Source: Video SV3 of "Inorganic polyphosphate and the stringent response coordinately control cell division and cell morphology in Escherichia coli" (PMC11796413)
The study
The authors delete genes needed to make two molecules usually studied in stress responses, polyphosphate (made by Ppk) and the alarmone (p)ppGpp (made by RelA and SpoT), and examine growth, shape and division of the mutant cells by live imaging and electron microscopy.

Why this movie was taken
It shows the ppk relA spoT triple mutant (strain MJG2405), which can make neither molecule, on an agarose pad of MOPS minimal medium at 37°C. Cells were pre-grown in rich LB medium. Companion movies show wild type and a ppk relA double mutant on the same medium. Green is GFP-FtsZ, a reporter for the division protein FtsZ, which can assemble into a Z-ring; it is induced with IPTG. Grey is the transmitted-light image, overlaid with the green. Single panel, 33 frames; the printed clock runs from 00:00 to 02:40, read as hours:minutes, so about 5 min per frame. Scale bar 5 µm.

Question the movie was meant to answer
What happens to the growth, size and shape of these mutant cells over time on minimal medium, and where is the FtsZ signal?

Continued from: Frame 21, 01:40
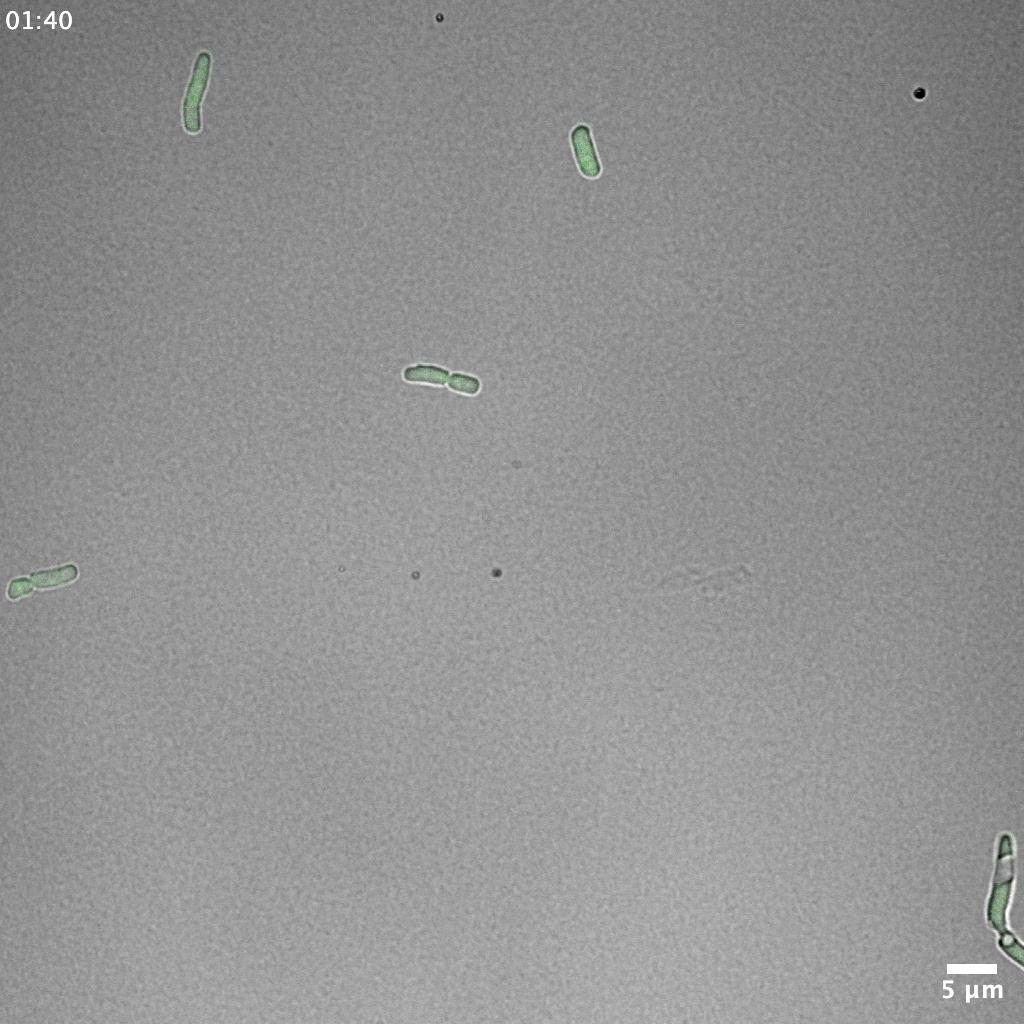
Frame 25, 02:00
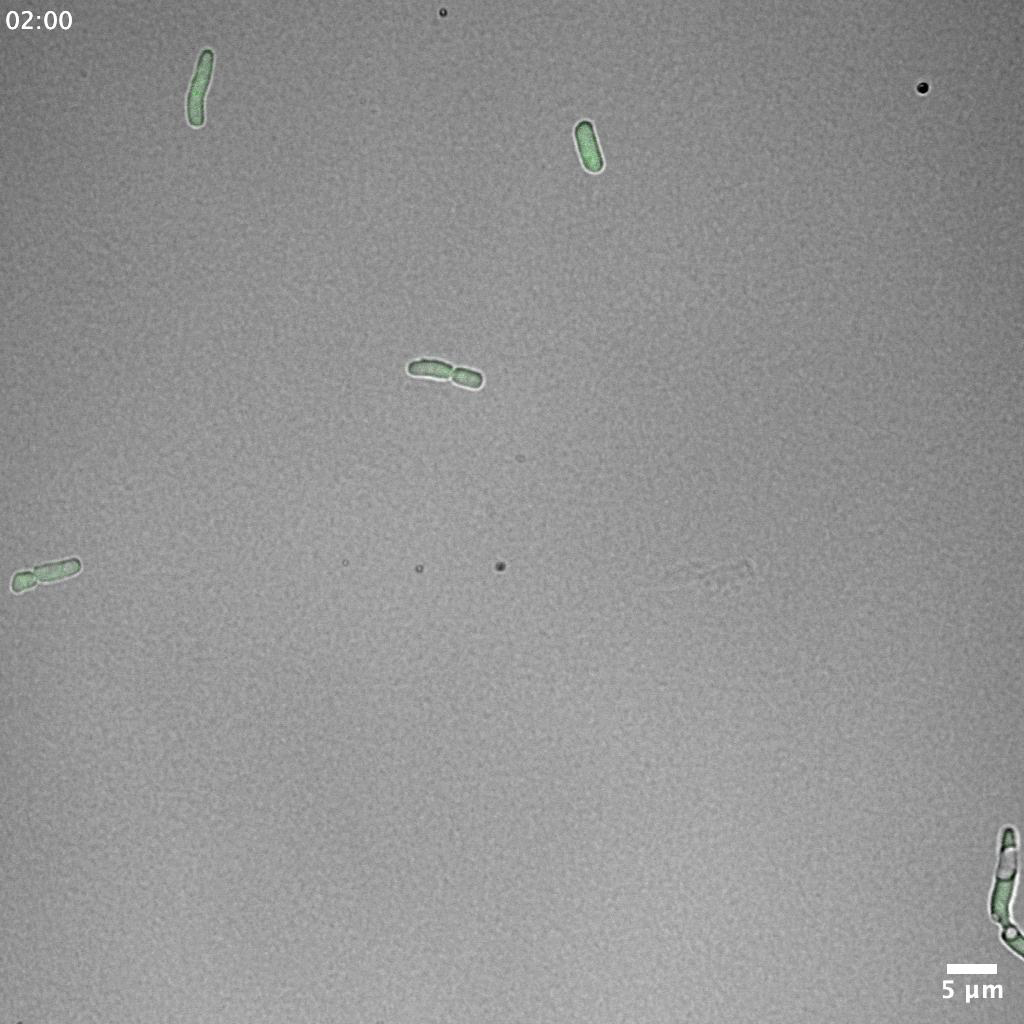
The growth arrest now extends to two hours: the long cell, short rod and central pair do not lengthen and stay unseparated. Their steady outlines and retained reporter fit a halt in growth with envelopes intact, probably because new protein and wall are limiting. The frames cannot say whether these cells are dormant or dying. GFP-FtsZ is still unevenly placed: the long cell's weak band sits where its first ring was, the central pair's focus at the constriction is now about twice its surroundings, and the short rod keeps its off-centre patch. Holding FtsZ at a division site needs no growth, but finishing the septum needs new wall, which may be why neither site pinches.

The damaged upper cell beside the scale bar still changes slowly. Its GFP-free compartment is at most 0.2 µm longer, within measurement error, but its face against the main body now looks rounded, bulging into the cytoplasm. Such a curved boundary fits a membrane-bounded, fluid-filled space, probably enlarged periplasm, although a vacuole-like compartment is also possible. The junctional pocket also persists as a round, sharply bounded space. GFP stays in both remnants, so this cell has not grossly lysed. The edge pair's larger daughter now shows a clearer round pale area near one pole, a sign that a second pair may be affected.

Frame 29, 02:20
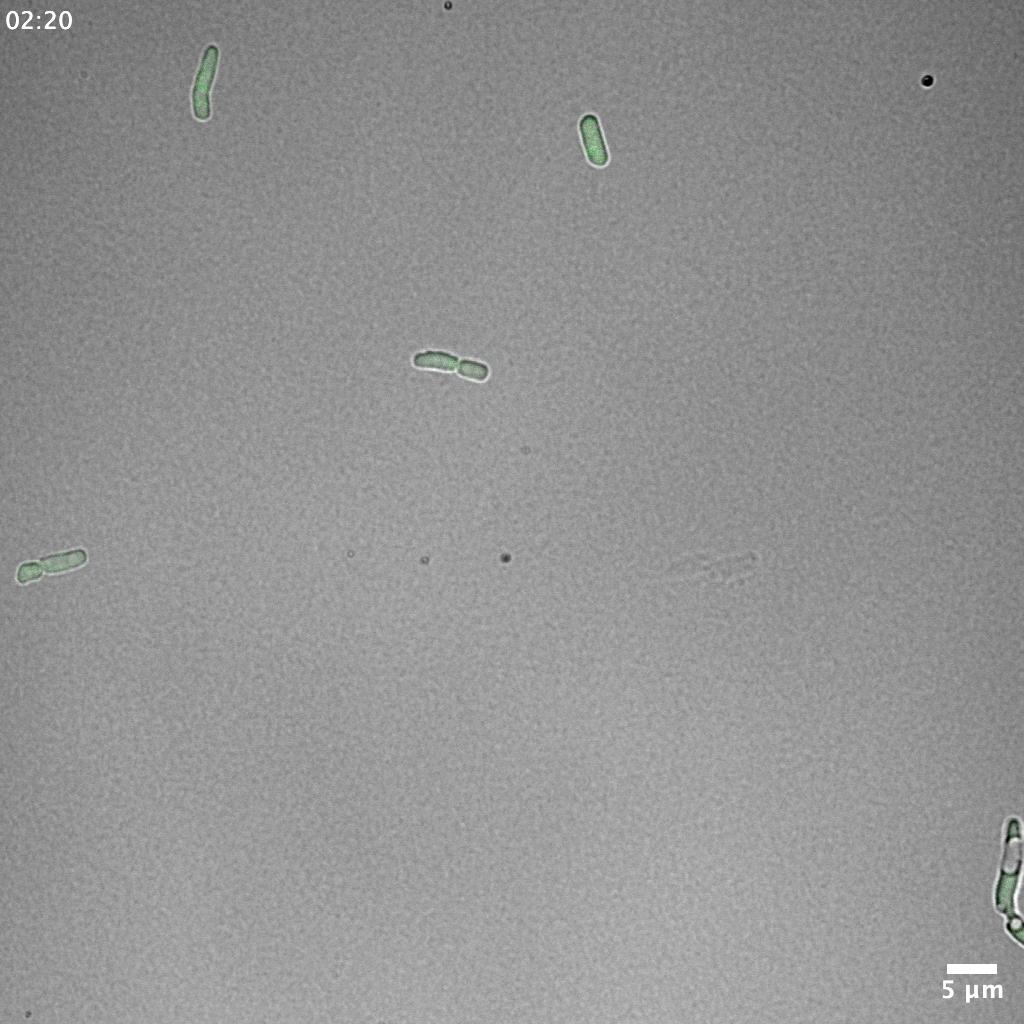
The mutant cells stay arrested in growth at 140 minutes, but the damaged upper cell beside the scale bar is still changing slowly. Its GFP-free compartment has lengthened by about another 0.3 µm, to roughly 3 µm, and keeps a curved face against the main body, while the polar cap and junctional pocket hold their sizes. Cytoplasm is therefore still being lost, far more slowly than around 01:00, so the shrunken cytoplasm approaches an osmotic balance without having quite reached it.

The long cell, short rod and both intact pairs neither lengthen nor separate, and the long cell has drifted down to about 8 µm. Its midcell GFP-FtsZ band has become more distinct, nearly twice the level on either side, and the central pair keeps a similar focus at its junction. Bleaching would dim bound and free GFP-FtsZ together, so a band that holds or gains brightness while the rest fades means subunits are being recruited or retained there. Whether this is a true, treadmilling ring or a static clump cannot be told. Because FtsZ collects at these sites, the failure to divide probably lies after FtsZ placement, in septum building that depends on growth, rather than in a lack of FtsZ. The edge pair's round pale area persists.

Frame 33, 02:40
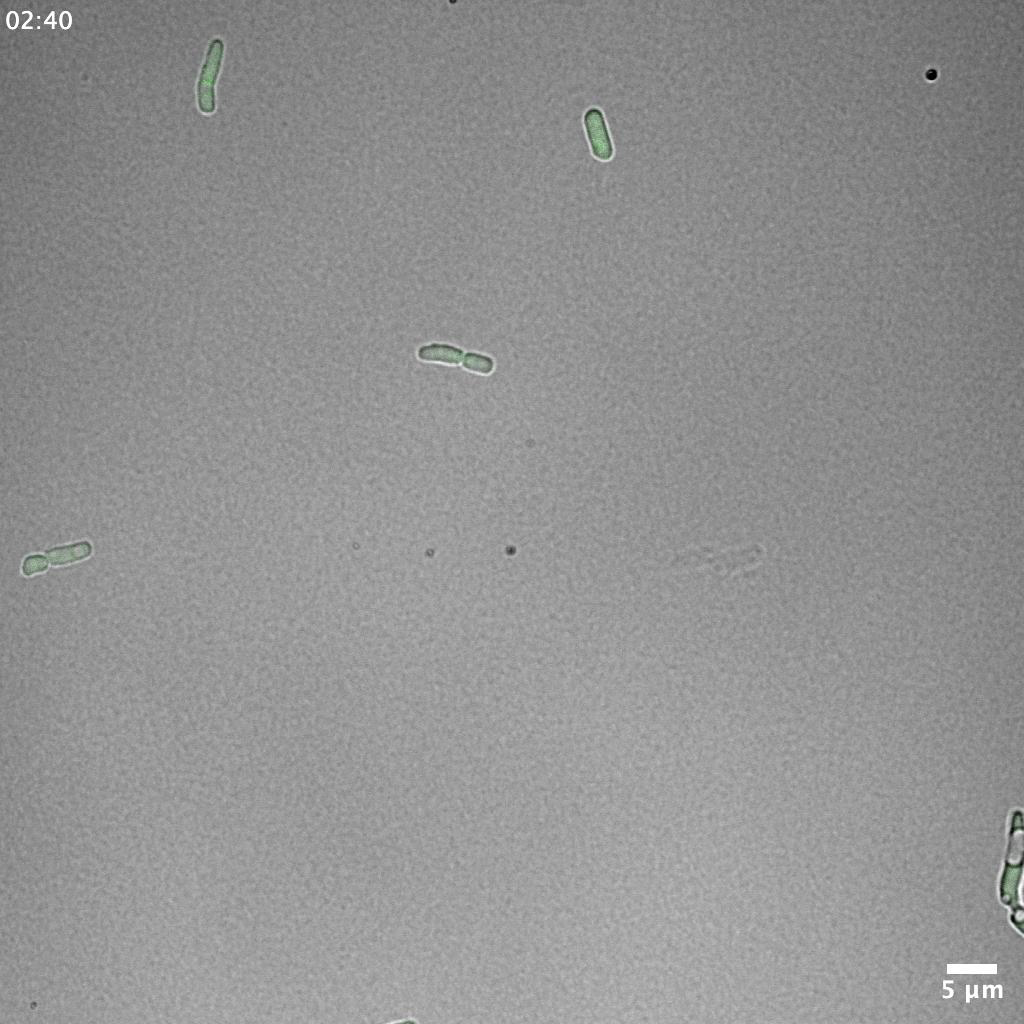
The mutant cells end the movie still arrested in growth. A population doubling hourly would have gained about sixfold in mass over 160 minutes, yet the long cell, short rod and both intact pairs neither lengthen nor separate. The long cell has slowly shortened, from about 9 µm at 00:10 to 8 µm. It has, however, re-formed a visible GFP-FtsZ band at midcell, at the site of the ring it lost by 00:10: weaker than the original, but about twice the level on either side and more distinct than 20 minutes ago. The central pair keeps its junctional focus and the short rod its off-centre patch. None of these sites has pinched further.

The damaged upper cell beside the scale bar keeps its large GFP-free compartment, now unchanged over 20 minutes, and both GFP-holding remnants. A small round pocket at the junctional end of its main body, faint at 01:00, is larger and sharper, perhaps further membrane retreat. The edge pair's larger daughter shows its pale round area more strongly.

Failure to adapt amino acid synthesis without (p)ppGpp remains the likeliest cause. The companion *ppk relA* mutant, which still has SpoT, grows and keeps rings on this medium, and this triple mutant grows on LB, so the arrest needs both SpoT loss and poor medium. Whether polyphosphate loss contributes, and whether these cells could recover, stays open.

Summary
*E. coli* normally survives a shift from rich to minimal medium by using (p)ppGpp to cut ribosome synthesis and help switch on amino acid synthesis. Growth then resumes, and FtsZ rings drive division. These cells, which lack (p)ppGpp and Ppk-made polyphosphate, did not resume growth in 160 minutes.

At 00:00 one long rod held a bright Z-ring, lost by 00:10 without dividing. From about 00:30 a weaker GFP-FtsZ excess returned at the same site and became a visible midcell band by the end. The central pair gained a focus at its constriction from about 01:00, and the short rod an off-centre patch from about 01:20. None of these sites pinched further, and no cell lengthened or separated.

Beside the scale bar, a pair lost the GFP-FtsZ focus at its junction at 00:40. Its upper cell then developed a GFP-free compartment, which reached about 2.5 µm by 01:20 and crept to just over 3 µm by 02:20, while both remnants kept GFP. This is probably inner membrane retreating from the wall. A nearly GFP-free pair, pale from the start, faded to a ghost.

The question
These mutant cells stopped growing: none elongated or completed a visible division between 00:00 and 02:40. They stayed rod-shaped at constant or slightly reduced length, and the main change of form was internal, in the pair beside the scale bar (00:40 to 02:40). GFP-FtsZ sat in one bright ring near midcell at 00:00 and 00:05 and at the scale-bar pair's junction until 00:35. Elsewhere it was mostly diffuse at first, but then concentrated weakly at the long rod's midcell and the central pair's constriction. It was excluded from the damaged cell's pale compartment.

Companion movies show wild type and the *ppk relA* mutant growing and dividing on this medium, and this triple mutant growing on LB. The arrest is therefore specific to this strain on poor medium and, compared with *ppk relA*, points to the loss of SpoT and so of the last (p)ppGpp. A contribution from polyphosphate, and reversibility, remain untested, and only a few cells are seen.

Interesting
1. *FtsZ returns to division sites without growth.* The long rod's band and the central pair's focus reach about twice their surroundings while total signal roughly halves, so simple bleaching does not explain them. I am fairly confident of the accumulation, less so that it is a working ring; focus could have hidden part of the early ring and aided its return. Photobleaching recovery and a septal wall label would show whether FtsZ turns over and whether the block lies in septum building.

2. *Cytoplasmic retreat may precede lysis.* The damaged cell's gaps arise near a pole and at the junction as its remaining GFP brightens, suggesting a concentrating cytoplasm. The pale pair already looked compartmented at 00:00, and the edge pair's larger daughter gains a round pale area, clear by about 02:00. A shared route to death is a guess. Periplasmic and inner-membrane reporters with propidium iodide, followed for longer, would test it.

3. *Some arrested cells shrink.* The long rod falls from about 9 to 8 µm between 00:10 and 02:40 and the short rod from about 6.1 to 5.7 µm, while the central pair barely changes after 00:15. Falling turgor, a drying pad or tilt could cause this. Osmotic shocks with membrane and wall dyes would test it.

